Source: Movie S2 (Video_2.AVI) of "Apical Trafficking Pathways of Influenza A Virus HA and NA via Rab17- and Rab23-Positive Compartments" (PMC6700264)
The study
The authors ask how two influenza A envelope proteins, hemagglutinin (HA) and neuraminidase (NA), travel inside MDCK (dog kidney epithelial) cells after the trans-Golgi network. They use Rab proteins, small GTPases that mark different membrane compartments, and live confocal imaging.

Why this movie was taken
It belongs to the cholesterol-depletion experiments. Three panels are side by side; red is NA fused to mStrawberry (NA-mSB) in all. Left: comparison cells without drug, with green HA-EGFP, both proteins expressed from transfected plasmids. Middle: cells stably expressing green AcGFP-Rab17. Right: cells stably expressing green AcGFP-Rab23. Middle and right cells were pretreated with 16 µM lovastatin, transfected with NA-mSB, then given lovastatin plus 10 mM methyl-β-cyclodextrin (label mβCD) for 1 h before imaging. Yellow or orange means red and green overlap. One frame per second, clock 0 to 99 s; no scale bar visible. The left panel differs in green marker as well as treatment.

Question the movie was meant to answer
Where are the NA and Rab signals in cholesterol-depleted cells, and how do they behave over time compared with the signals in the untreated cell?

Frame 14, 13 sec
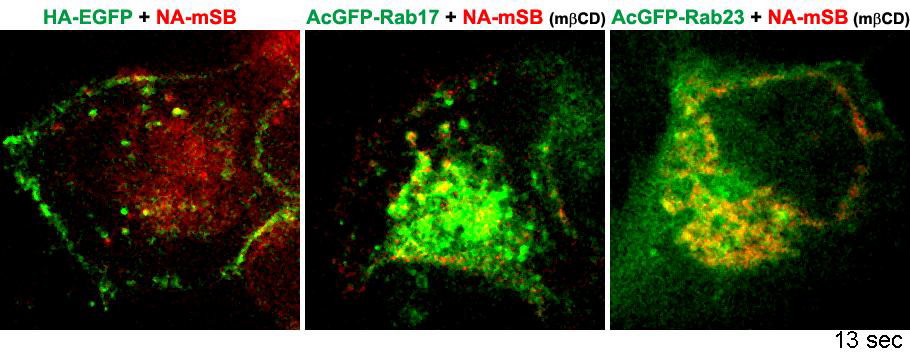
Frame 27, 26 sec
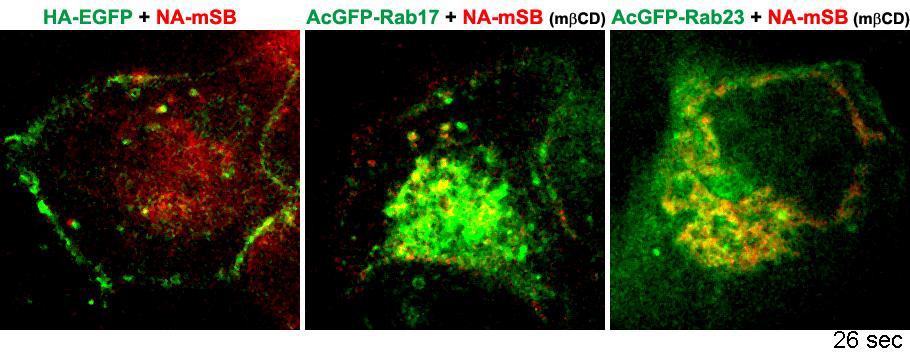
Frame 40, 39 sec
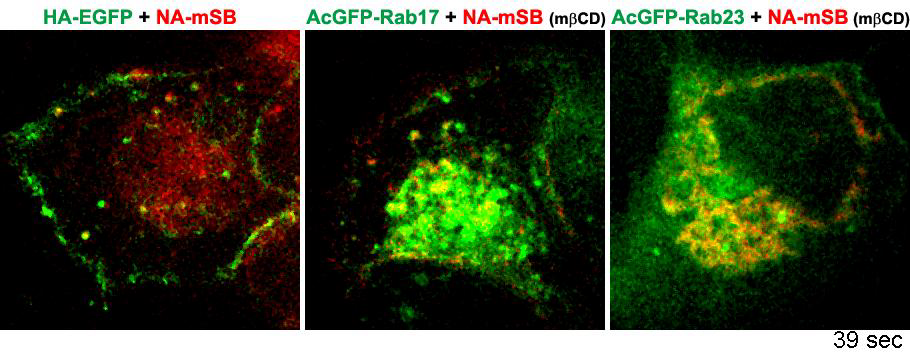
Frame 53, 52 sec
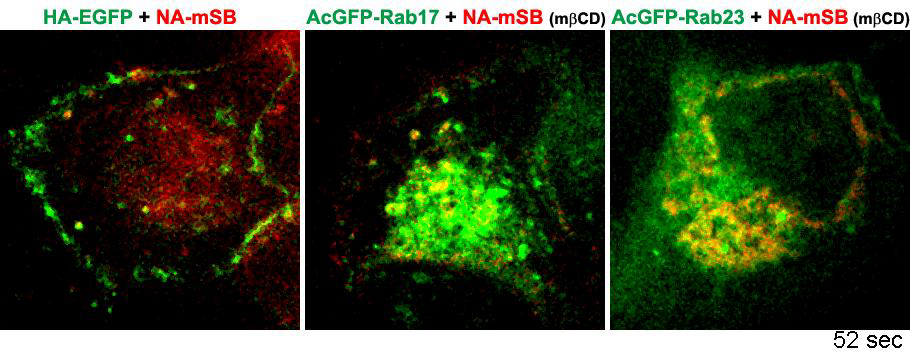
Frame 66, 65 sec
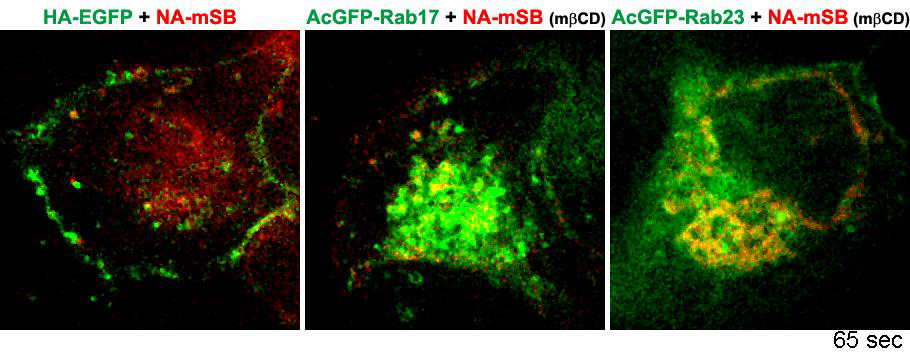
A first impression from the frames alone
An HA-lined ring opens, closes, and begins again at the same site. Frames: diffuse HA becomes a patch at about 14 s, opens to a ring widest at about 28-34 s, contracts to a bright patch by about 51 s and is gone by about 60 s. Faint HA returns at the site from about 74 s and looks ring-like again by about 88 s. Inference: a repeating dorsal membrane dome, such as a bleb, crossing the optical section. NA is scarce on it, so its membrane resembles the HA-rich margin and not the NA-rich interior. A macropinocytic cup or vacuole is an alternative. The second ring is faint and incomplete at the end.

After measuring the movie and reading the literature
A patch of cell surface balloons and collapses
In one untreated kidney cell making two flu surface proteins, a circle of membrane about 9 micrometres wide opens, shrinks to a bright spot and vanishes within about 45 seconds, and a fainter one seems to start about a minute later nearby; an ordinary surface bubble (bleb) is the likeliest cause but was not tested.

One complete event in one cell is solid. In the untreated cell, HA forms a loose patch near the right-hand neighbour at about frame 14, opens into a closed ring, stays widest at frames 28-36, then narrows to a bright spot that is gone by frame 60. With the same search applied everywhere, the site outscores all 214 control positions at frames 40-44 and all but one at frames 28-36, and falls to nothing at frames 62-72. Matching the figure's scale bar to the movie gives a peak diameter of about 9.4 um.

The restart is weaker. HA signal returns about 63 s after the first patch. A ring is suggested only at frames 92-100, where 8 of 214 controls score as high, and about 2 um from the first centre; at frames 77-91 no ring is distinguishable. The movie ends before any closure, so a repeating cycle is not shown.

The first reader's statement that NA is scarce on the ring is not supported. A red rim is visible around the upper side, but as a full ring it does not beat matched controls. The NA content is open.

What could it be? The rim is 1.7 times brighter when shrinking than when growing at comparable radius (15.0 against 26.1). That speaks against a rigid sphere drifting through focus, and fits membrane stretched and then gathered. Nothing vesicle-like remains, and the neighbouring border is restless too. A bleb fits these best. Against it, opening and closing take similar times, while published blebs usually inflate in 10-30 s and retract over 1-2 min. The ring is also inside the cell outline in a single plane. A macropinocytic cup, dimple or vacuole cannot be excluded, because interior signal does not tell cytoplasm from medium. The deciding tests (z-stack, actin, dextran, myosin inhibition) do not exist here, so I give a bleb about 50%; its dorsal position, direction and force are inference.

The paper does not mention the event. Figure 8C shows this cell, but by landmarks covers roughly movie frames 58-82, between the two events. Figures S1 and S2 show other experiments. The only other HA/NA live cell, in Movie S1, shows no such ring, with limited sensitivity.

Bleb cycles and consecutive blebs are well described, and many viral infections cause blebbing. A plasma-membrane protein such as HA lining one would be expected. What remains is a clear but probably ordinary event, without a control for any viral influence, and it does not bear on cholesterol depletion.

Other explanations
1. Circular dorsal ruffle or macropinocytic cup, about 22%. For: ring closing to a bright spot, inside the outline; similar opening and closing speed is no problem for it. Against: no vesicle remains after f60; opens in about 15 s, fast for a circular ruffle (general knowledge).
2. Vacuole, inward dimple or neighbour's protrusion, about 17%. For: inside the outline, near the border, interior darker in red than the surround. Against: interior red at f30-42 (27-34) is about that of the same disc after collapse (28-31), so no fluid void is demonstrated; rim brightening is not expected of a passive vacuole.
3. Rigid sphere or focus change crossing the plane, about 8%. For: gives patch-ring-patch. Against: rim brightness differs at comparable radius (15.0 vs 26.1).
4. Noise or codec artefact: under 2% for ring 1. For calling ring 2 a ring, about 25% chance that it is chance structure (8 of 214 controls as high).

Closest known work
Nearest: PMC4632591 (opened), bleb cycle of 10-30 s expansion, 1-2 min retraction, then again. Same: round expanding and retracting membrane that can restart. Differs: here closing takes about 20 s, outward bulge unproven, membrane marked by influenza HA. What is left as new: only that HA marks such an event in one MDCK cell.
PMC7817837 (opened): DLD1 blebs with membrane marker, expansion faster than retraction; differs from near-equal speeds here.
PMC9337749 (opened): review; unfolding membrane feeds growth, reformed cortex drives retraction or a consecutive bleb.
PMC13213987 (opened): membrane proteins on bleb surface and base; other proteins and cells.
PMC5425256 (opened): blebbing is common in viral infections, studied with vaccinia; here only transfected proteins.
PMC8355319 (search abstract only): 3D macropinosome formation; nearest for the cup rival.
Eight searches gave no paper on HA/NA-lined bleb cycles.

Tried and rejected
Duplicate frames: none. Channel misregistration: 0-2 px, although in some sectors red peaks 3-6 px outside green, so part of the red rim may be material packed around the ring. My earlier claim that NA outlines the ring was lowered after matched controls (13-16 of 214 as high), and at f84-91 a high red score (3 of 214) has no matching green ring. My first, unmatched ring-2 test was replaced by the matched one. Coarse ring fits before f14 and after f58 follow puncta or noise. The whole-panel ring scan was puncta-sensitive and found the true ring only at f41-44. Interior red did not separate cytoplasm from medium.

